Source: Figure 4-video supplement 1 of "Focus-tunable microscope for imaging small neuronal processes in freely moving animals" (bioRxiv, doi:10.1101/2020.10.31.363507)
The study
The authors build a light (about 1.4 g) head-mounted one-photon microscope with an electrically tunable liquid crystal lens, which shifts the focal plane without moving parts, and test it for calcium imaging in the brain of freely moving mice.

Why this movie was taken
It is a time-lapse recording made while a mouse explored a new cage. VGluT2-IRES-Cre mice received a Cre-dependent AAV (CAG-Flex-GCaMP6s) in the motor cortex, so Cre-expressing neurons carry the calcium sensor GCaMP6s (brighter when calcium rises). A thin GRIN lens probe (0.5 mm) with a 45° prism was implanted; the tunable lens was used to set the focal depth before recording. Left: behaviour camera view of the tethered mouse in the cage. Right: GCaMP6s fluorescence in greyscale from the motor cortex; the paper describes neurons and fine processes, including dendritic branches. Scale bar 50 µm. Methods give acquisition at 30 frames per second; no clock is printed and the playback speed is not stated.

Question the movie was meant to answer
Can calcium signals be followed in individual neuronal structures while the animal moves freely, and how does activity in different structures compare over time?

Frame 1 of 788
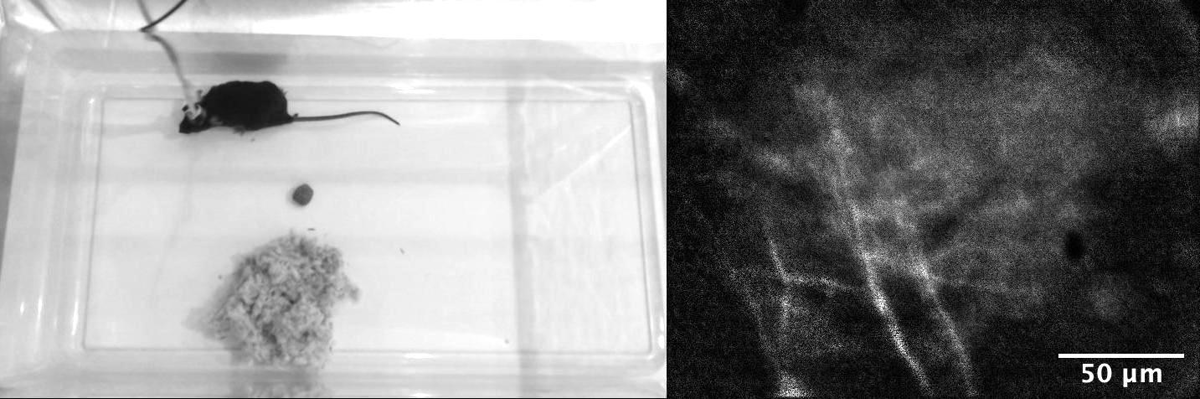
Glutamatergic neurons of the mouse motor cortex are being watched while their owner explores a new cage. Cre driven from the VGluT2 locus confines GCaMP6s to a subset of excitatory cells. When such a neuron fires or receives strong synaptic input, calcium enters through voltage-gated channels and NMDA receptors, binds the sensor's calmodulin domain and brightens it. From other work, GCaMP6s rises within a few hundred milliseconds of spiking and decays more slowly, so it reports bursts better than single spikes. The experiment asks whether separate processes can be followed during movement, and whether they become active together or independently.

The mouse stands along the cage wall with its head low, though one frame cannot say whether it is walking or paused. In its cortex, two long, roughly parallel processes stand out, with a thinner one beside them and a fine process crossing between; their calibre and course suggest dendrites, some possibly branches of one cell. The diffuse glow around them is probably out-of-focus neurites and somata, which one-photon imaging does not reject. Their brightness is not yet evidence of firing, since sensor level, thickness and focus also set it, and a lone grainy frame cannot show that the cortical image was taken at the same moment as the behaviour view. It is therefore a map of structures rather than a resting baseline.

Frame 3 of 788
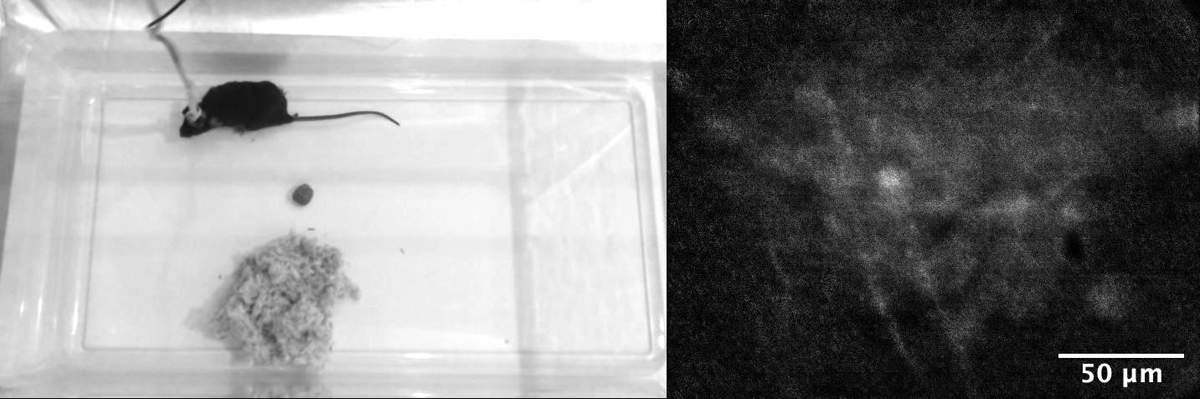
A rounded structure about 9 µm across is bright with calcium beside the upper part of the longer process, and a fine process running across just below it is faintly lit. The structure's size and shape suggest a small or defocused soma in a transient, though a dendrite seen end-on is possible.

The brighter network of the first image, with its two long processes, side neurite and crossing process, has been replaced all at once. Calcium clearance is an unlikely cause: at 30 frames per second, two frames are far too short for GCaMP6s to decay this far, and the diffuse glow falls as well. The dendrite outlines that remain keep their places, so sideways motion is not the cause, and the mouse holds the same posture in a continuous behaviour view. The first fluorescence image therefore probably belongs to another moment of the recording, although an abrupt focal change cannot be excluded. Either way the loss should not be read as dendrites recovering from shared activity. The longer dendrite and its right-hand companion are dim here, and this is the safer starting state for judging their later activity.

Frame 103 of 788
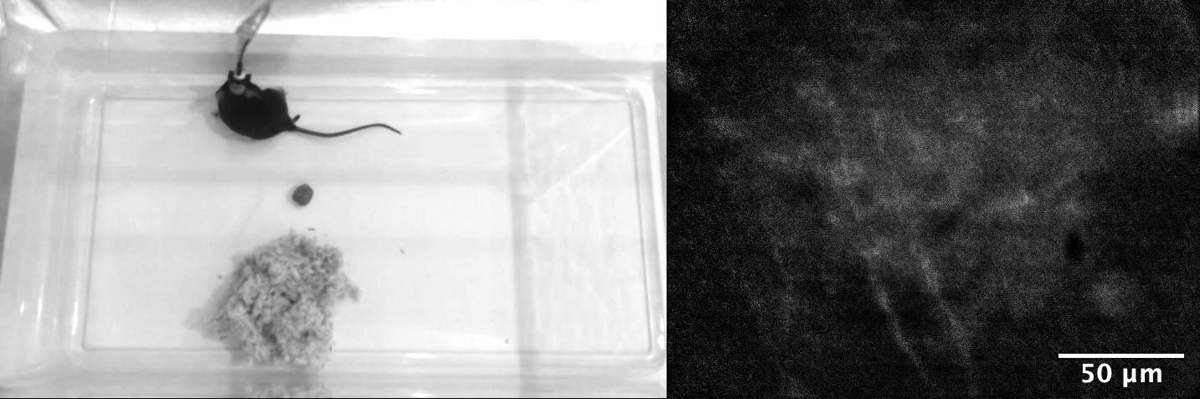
A process running across the two long dendrites went through its own calcium transient. It brightened in two steps along roughly 90 µm, including an obliquely rising branch, peaked about a third of the way through the interval, then faded gradually to a short remnant. A finer process above it rose and fell at about the same time, so the two may belong to one neuron or share input. Signal along the whole visible length suggests back-propagating spikes or a widespread dendritic spike rather than a single synaptic site. The longer dendrite and its right-hand companion did not follow this course, and the companion became somewhat clearer late on, which favours separate activity, although a focal shift could contribute.

The rounded structure lost its signal before that peak, halving in about ten frames, so its event was brief. The mouse kept its head low through the peak, then turned toward the wall during the decay. The transient therefore preceded the turn, but one pairing cannot link them. The crossing process halves its signal about 26 frames after the peak; at 30 frames per second that is roughly 0.9 s, a decay that suits GCaMP6s and real-time playback.

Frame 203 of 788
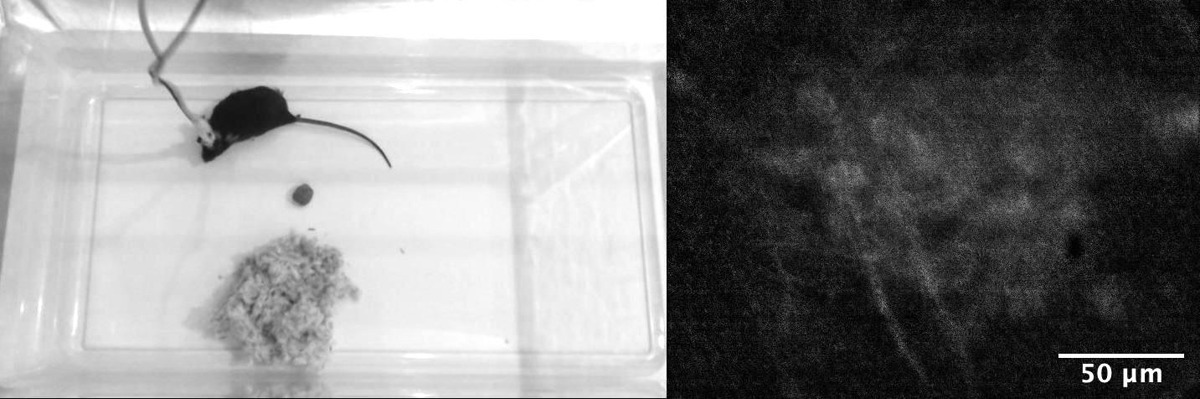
A staggered sequence of calcium transients passed through neighbouring structures. As the crossing process finished its decay, two parallel oblique processes above the long dendrites brightened together within a few frames, the lower and stronger one along about 50 µm. Its signal halved in about half a second. A cluster of fine, comb-like processes farther along the field rose with them. Next a compact body about 12 µm across peaked beside the upper part of the longer dendrite. It lies nearly 20 µm from the rounded structure active at the start, so it is probably a different cell. A thin process rises from it, which favours a small soma or a dendritic branch point, probably firing a spike burst. Its signal then fell gradually to a faint remnant, as expected when pumps clear calcium and GCaMP6s slowly releases it.

The longer dendrite and its companion stayed visible without a matching surge, so a whole-field illumination change is unlikely and the activity looks local to particular structures, though a small focal shift could add to it. The body peaked as the mouse began bringing its head back from the wall, and it decayed while the mouse stretched out and lowered its head into the cage. That timing could fit movement-related activity, but one pairing cannot establish it.

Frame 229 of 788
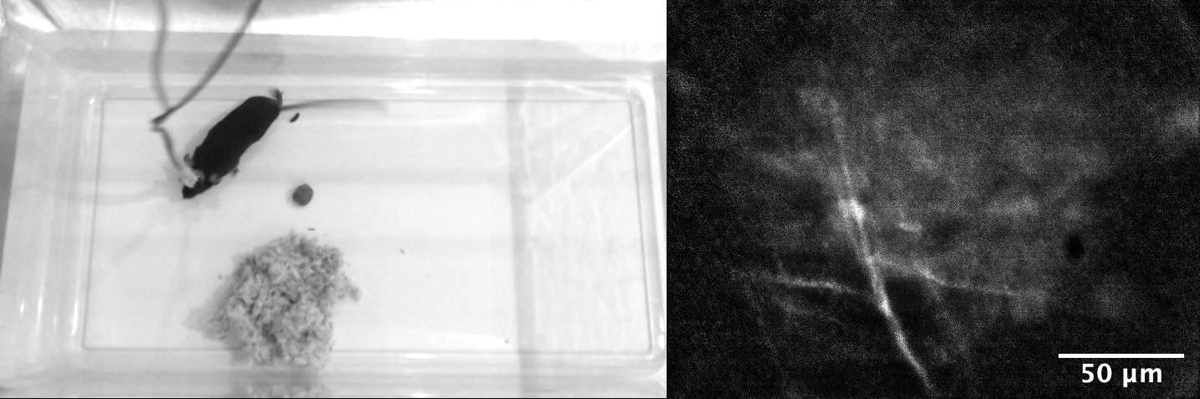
A calcium transient is now filling the longer dendrite and what look like its side branches. A compact body about 9 µm across, sitting on the dendrite, lit up first; then signal strengthened along the dendrite and one lateral branch, and the opposite branch and a thin process above the body followed. GCaMP6s now marks a connected-looking arbor more than 100 µm long. A spike burst back-propagating into the dendrites, or a dendritic spike opening voltage-gated calcium channels, could produce this. The staggered rise need not trace conduction, which takes milliseconds; local calcium load and sensor kinetics may set it.

The body lies about 15 µm farther down the dendrite than the one active in the last interval, so it is a new participant. It may be a branch point or swelling of this dendrite, since it leads the arbor, or a separate small soma that overlaps it. The right-hand companion dendrite stayed faint, so it probably belongs to another cell or was not recruited.

Meanwhile the mouse stretched forward from a hunched posture and apparently dropped a faecal pellet. The body brightened as this stretch began, but movement could also have shifted the focus.

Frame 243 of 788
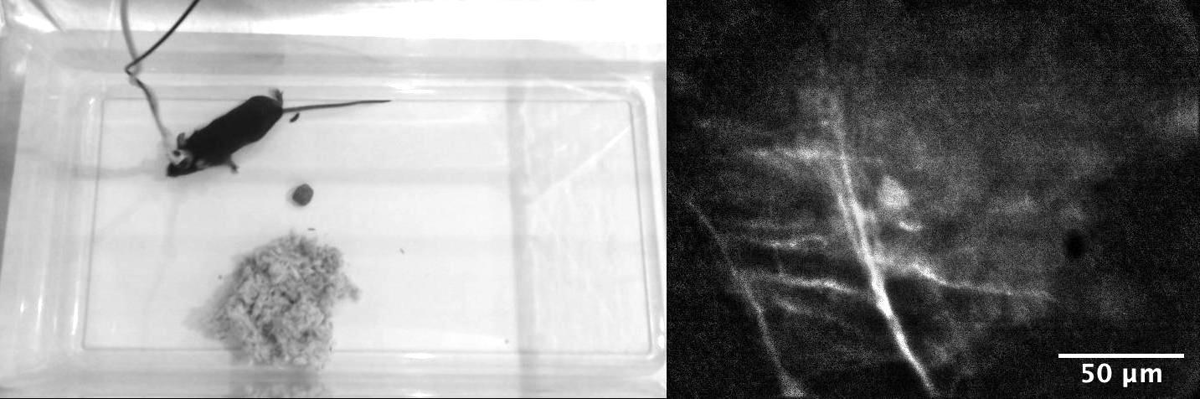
The calcium transient has spread from one arbor to much of the visible network. GCaMP6s kept rising in the longer dendrite and its side branches. Another long dendrite, on the far left of the side branches, emerged from near darkness; it is called the second long dendrite from here on, and it is not the right-hand companion, which is hard to separate from the glow around it. A rounded body about 10 µm across, probably a soma, brightened beside the longer dendrite. More lateral processes followed. Several neurons probably fired bursts in response to shared input, opening their voltage-gated calcium channels within a fraction of a second. The body lies about 16 µm from the bright spot on the dendrite, so the two are separate, and the spot now merges into what look like two closely parallel strands, so this may be a bundle from more than one cell.

The mouse swung its head to its right as this recruitment began, then nearly held it there while the signal kept climbing. That fits turn-related activity and calcium build-up, although a focal shift during the turn could have revealed some structures.

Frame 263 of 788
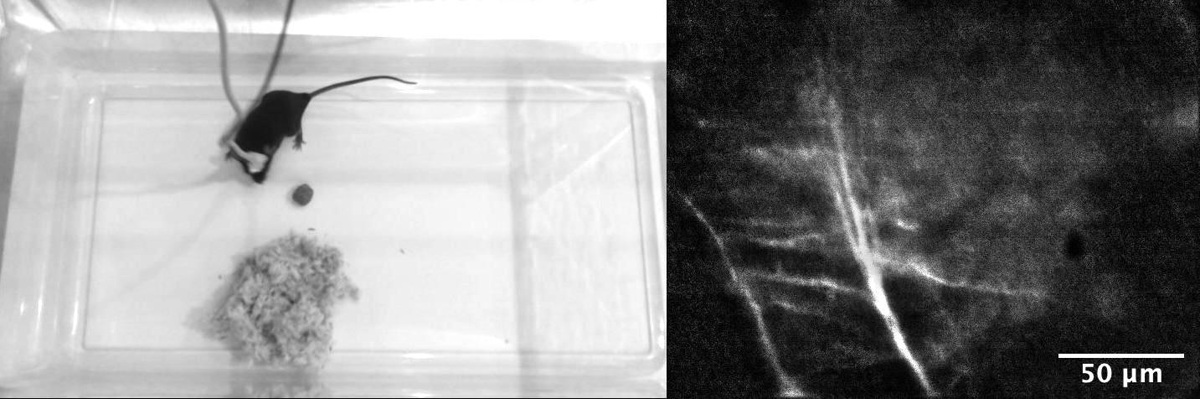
The network-wide calcium event is now breaking up, with each structure following its own course. The rounded soma beside the longer dendrite is recovering first: its GCaMP6s signal has fallen smoothly to less than half its peak, at a pace of about 0.7 s per halving, as expected if its burst has ended and pumps are clearing calcium. The upper lateral process also fades, mostly late. The longer dendrite and its lower branches stay bright, and the second long dendrite peaks after the soma and ends somewhat stronger than it began. Those cells are probably still firing or received a larger calcium load, so shared recruitment did not mean a shared time course. The soma's separate decay also makes it less likely that it feeds the persistently bright strands, though soma and dendrites of one neuron can clear calcium at different rates.

During this decay the mouse turns left, head first and then hindquarters, toward the small dark object. The dendrites move by less than a micrometre meanwhile, and the soma's decline has no step at the turn, so clearance explains it better than refocusing, although small axial shifts would not show as sideways motion.

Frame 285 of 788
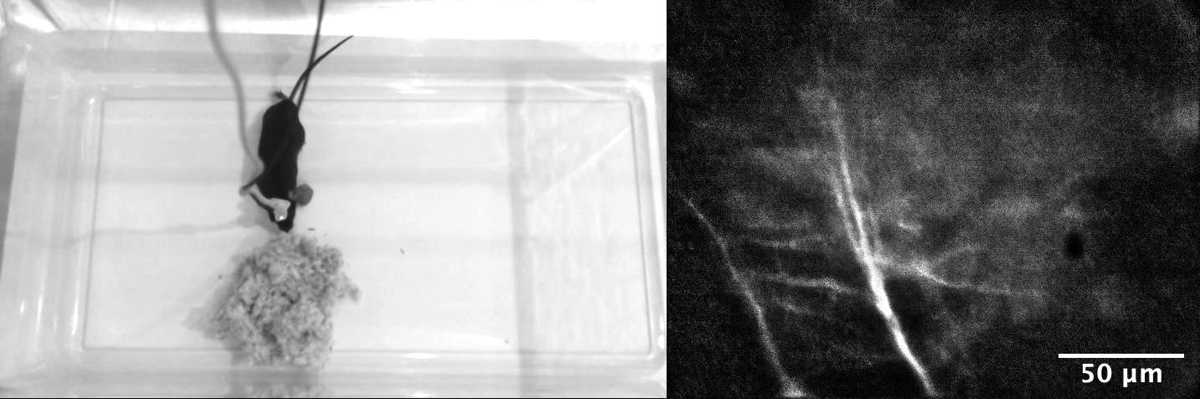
The broad calcium event is subsiding in the side branches while one fine branch joins late. GCaMP6s signal falls gradually in the lateral processes on both sides of the longer dendrite and in part of the second long dendrite, as expected if spiking has eased and pumps are clearing calcium. The thick lower trunk of the longer dendrite stays bright. It may still be firing, but its larger volume clears calcium more slowly and, in one-photon imaging, gives more signal.

Against this decline, an obliquely rising branch off the right-hand lateral process brightens midway and remains visible, though it is already weakening at the end. It lies well below the oblique branch of the earlier crossing process, so it is a different neurite. Its outline appears without an obvious sideways shift of the network, so local input or a separate neuron could explain it, though a small focal change remains possible.

The branch emerges about when the mouse's snout reaches the dark object. The mouse then straightens and stretches past it to the nest material, while most side branches keep dimming, so locomotion alone does not sustain their activity.

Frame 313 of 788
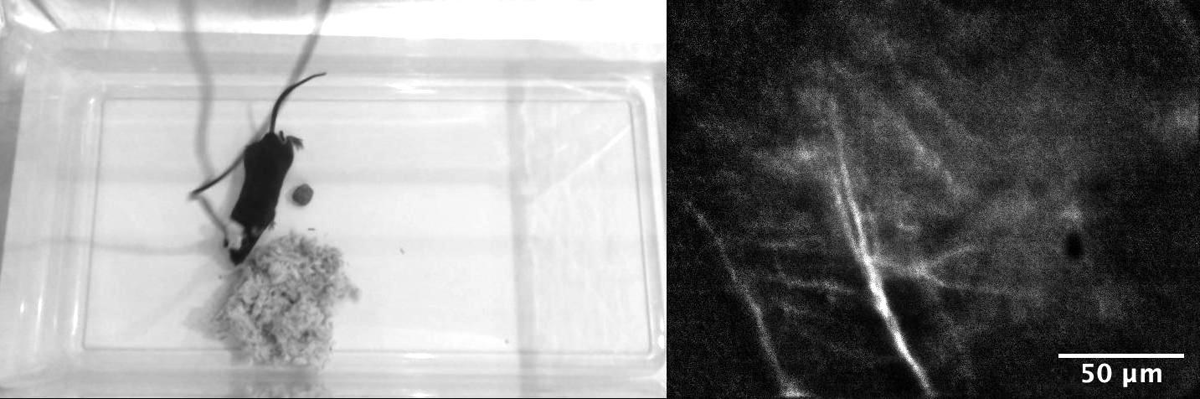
A new pair of neurites is having its own calcium transient while the earlier network event keeps draining away. Two roughly parallel oblique processes, each about 50 µm long and lying above the right-hand lateral branches, emerge midway, become clearest soon after, and are already dimming at the end. Both rise and fall together, so they may be sister dendrites or neighbouring cells sharing input. They retrace the pair that lit up just after the first crossing transient, so this is a repeat event, with the same rise within a few frames and halving in about half a second.

The oblique branch off the right-hand lateral process, which had been fading, rises again with the pair to at least its earlier level, so it received fresh activity while the outer end of that process faded. GCaMP6s meanwhile declines in the second long dendrite and the left lateral processes, consistent with calcium clearance, whereas the thick trunk loses only a little.

The pair appears as the mouse swings its head along the nest edge. The dendrites barely shift sideways, favouring local activity, but head movement could have changed the focus slightly.

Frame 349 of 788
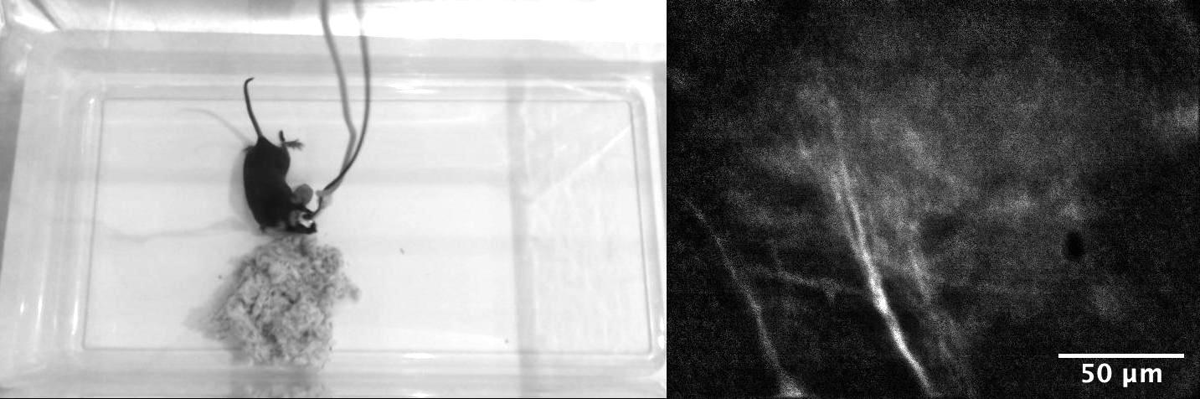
Calcium activity is passing from the right-hand lateral process to neighbouring structures. The lateral process and its late-joining oblique branch lose GCaMP6s signal stepwise until almost nothing remains, and the oblique pair above them fades early; clearance after spiking would explain both. As they decline, a hazy patch brightens between them and the longer dendrite, and within it the rounded soma of the network event has a second, weaker transient that peaks about midway and is mostly gone by the end. A steep, thin neurite, about 30 µm long, then emerges beside the trunk and crosses the lateral process's former course. It lies on the line of the longer dendrite's right-hand companion, so it is probably part of that dendrite rather than a branch of the soma.

The thick trunk stays bright long after its side branches dimmed. It was several times dimmer before the network event, so a high resting signal is not the reason; its smooth, very slow decline, with no new peak, fits prolonged clearance of a large calcium load or firing that tapers off.

The fading and haze begin while the mouse is still nosing the nest, before it pulls back and swings its head left toward the dark object. The turn therefore cannot have started them, though it may have shifted focus enough to sharpen the steep neurite.

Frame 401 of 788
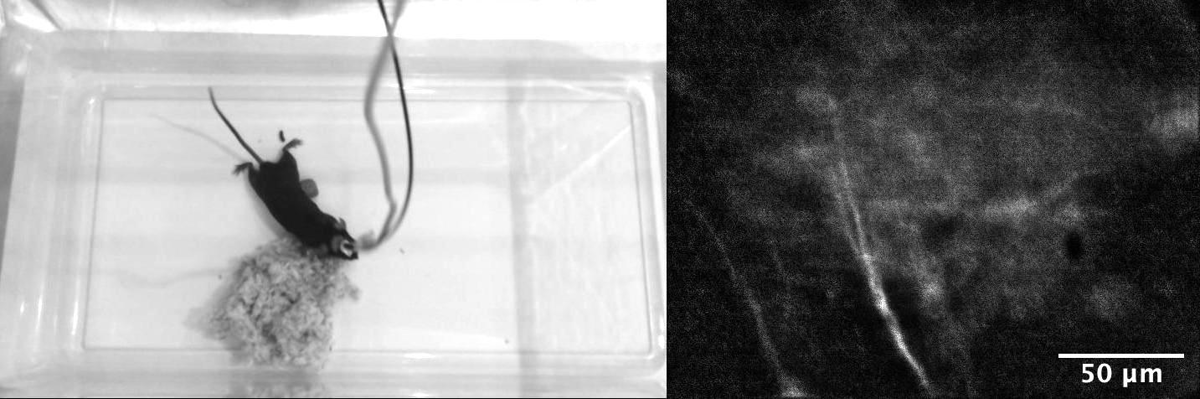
The crossing process is having a second calcium transient that closely repeats its first. GCaMP6s brightens quickly along about 90 µm, including the obliquely rising branch, then holds and fades gradually to a weak remnant. The finer process above again rises and falls with it. This repeated pairing strengthens the idea that the two belong to one neuron or share a strong input, and it is harder to attribute to a chance focal shift. The fast rise, within a few frames, and the halving over roughly 0.8 s fit a spike burst followed by calcium clearance.

The thick trunk keeps its slow decline without following this event, while the left lateral process and steep neurite fade. A blurred patch at the field's right margin, probably an out-of-focus soma, strengthens as the transient rises but does not fade with it. Late on, a small spot appears beside the lower trunk, on the course of the right-hand companion dendrite.

The rise accompanies a head swing to the mouse's left at the nest edge, and the fading continues as it stretches forward. Movement-related firing is possible, but focus may contribute to the exchange of visible neurites.

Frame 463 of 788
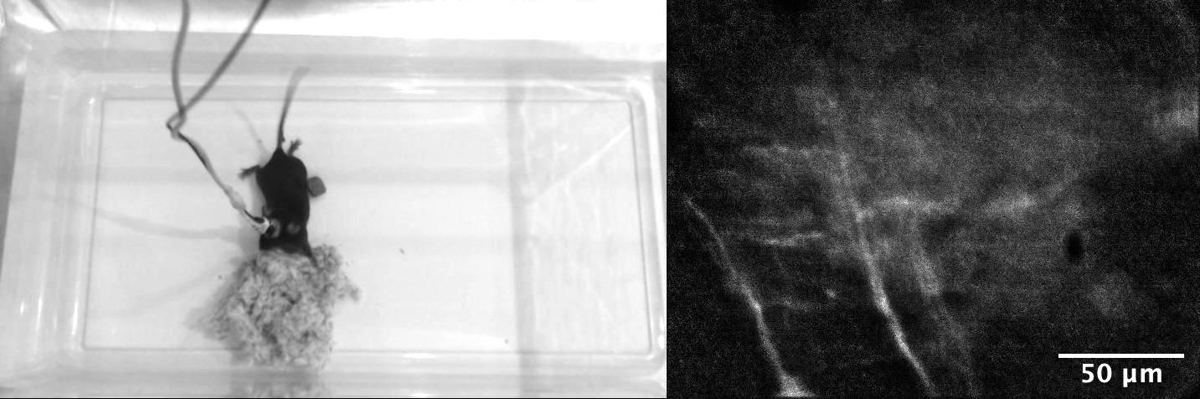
Calcium activity moves from the longer dendrite to the second long dendrite and its neighbours. The bright spot on the longer dendrite has a brief transient of its own, peaking early and halving in about 0.7 s. It is in the same place as the body that led the whole arbor into the network event, yet this time the arbor does not follow, so the spot may be a separate small soma lying over the dendrite, or a local dendritic event. The thick trunk below continues its gradual dimming; this fits waning spiking and calcium clearance better than a fixed high resting signal. As it declines, GCaMP6s rises late along the second dendrite, in several fine left-hand processes and along the inner stretch of the crossing process, whose oblique branch joins only weakly. The left-hand structures were recruited in the earlier network event, so they probably share an input, but here they brighten without a surge in the trunk.

The spot peaks while the mouse still reaches past the nest edge. The mouse then swings its head to its right and burrows into the nest, and the strongest recruitment comes as its body straightens. A right turn also accompanied the earlier event, hinting at movement-related input; however, a repeated focal shift could also exchange trunk for second dendrite.

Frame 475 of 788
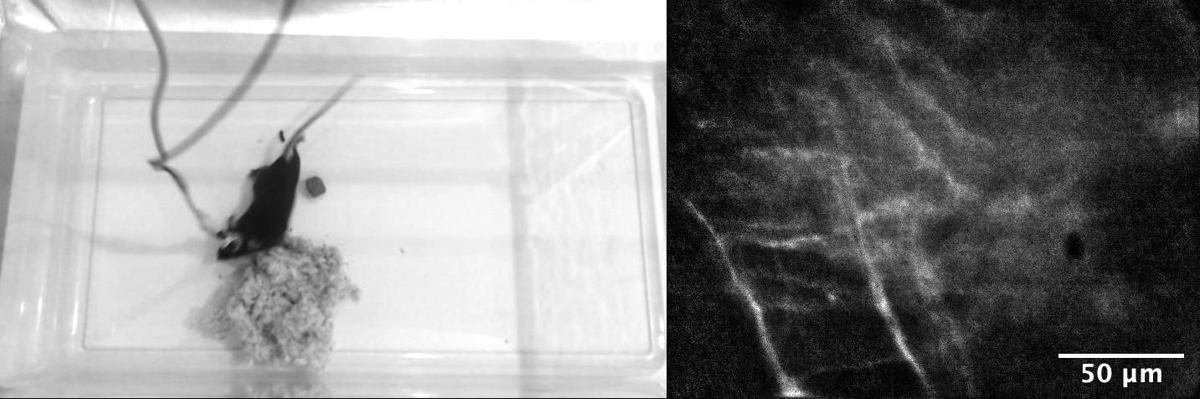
The oblique pair above the right-hand lateral branches is having another calcium transient, its third. Both processes emerge within a few frames and strengthen together over roughly 50 µm; by the end the upper one is softening while the lower stays clear near its lower end. They have paired in the same way each time, so they probably belong to one neuron or share a strong input. A rise this fast suits a spike burst reaching the dendrites.

GCaMP6s also increases in the second long dendrite, in the fine left-hand processes and in a thin neurite crossing low between the two long dendrites. The inner stretch of the crossing process stays bright, while its outer oblique branch fades late. Recruitment therefore continues, but not uniformly.

The pair appears as the mouse lifts its snout from the nest and swings its head to its right; its earlier event also accompanied a head swing along the nest edge. This supports movement-related input, although the same head posture could restore the same focal plane. The dendrites do not shift sideways, which excludes only lateral motion.

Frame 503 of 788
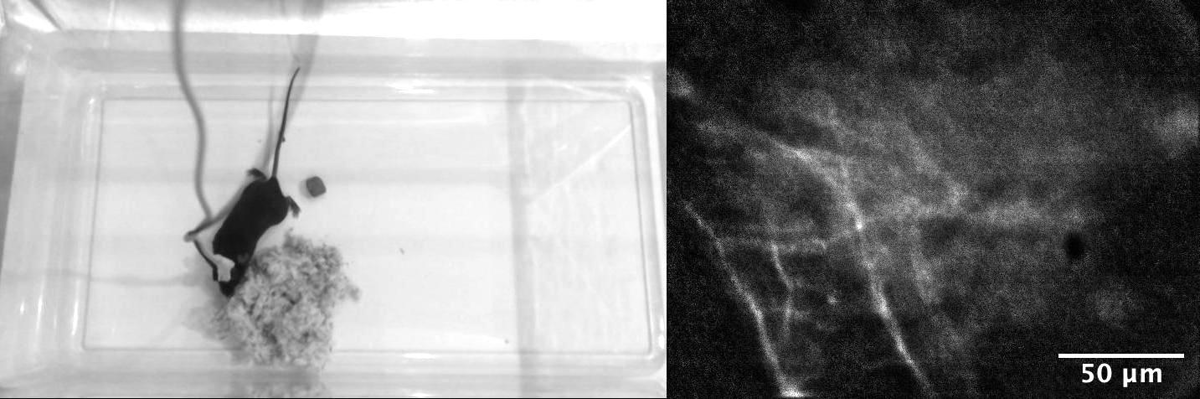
The oblique pair first ends its calcium transient, then a new set of structures lights up abruptly. Both oblique processes lose GCaMP6s signal gradually until little of the upper one remains, consistent with clearance after spiking, while the mouse holds its head along the nest edge. The bright spot region of the longer dendrite starts to rise during this decay.

Within the last five frames, a compact body at the upper-left margin, a process running from it down to the longer dendrite, and a steep, forked neurite between the two long dendrites all emerge. They rise about as fast as the oblique pair did, so a shared burst is a good explanation. Several fine left-hand processes have been fading since shortly after the last interval began, as clearance predicts, but the lowest of them and the low crossing neurite vanish within a few frames. GCaMP6s should not decay this fast at 30 frames per second, so a small focal shift is probably part of the exchange.

It coincides with the mouse swinging its head to its left into the nest. Head posture may therefore have helped to hide or reveal the finest processes. Both long dendrites persist nearly in place, so lateral motion is small.

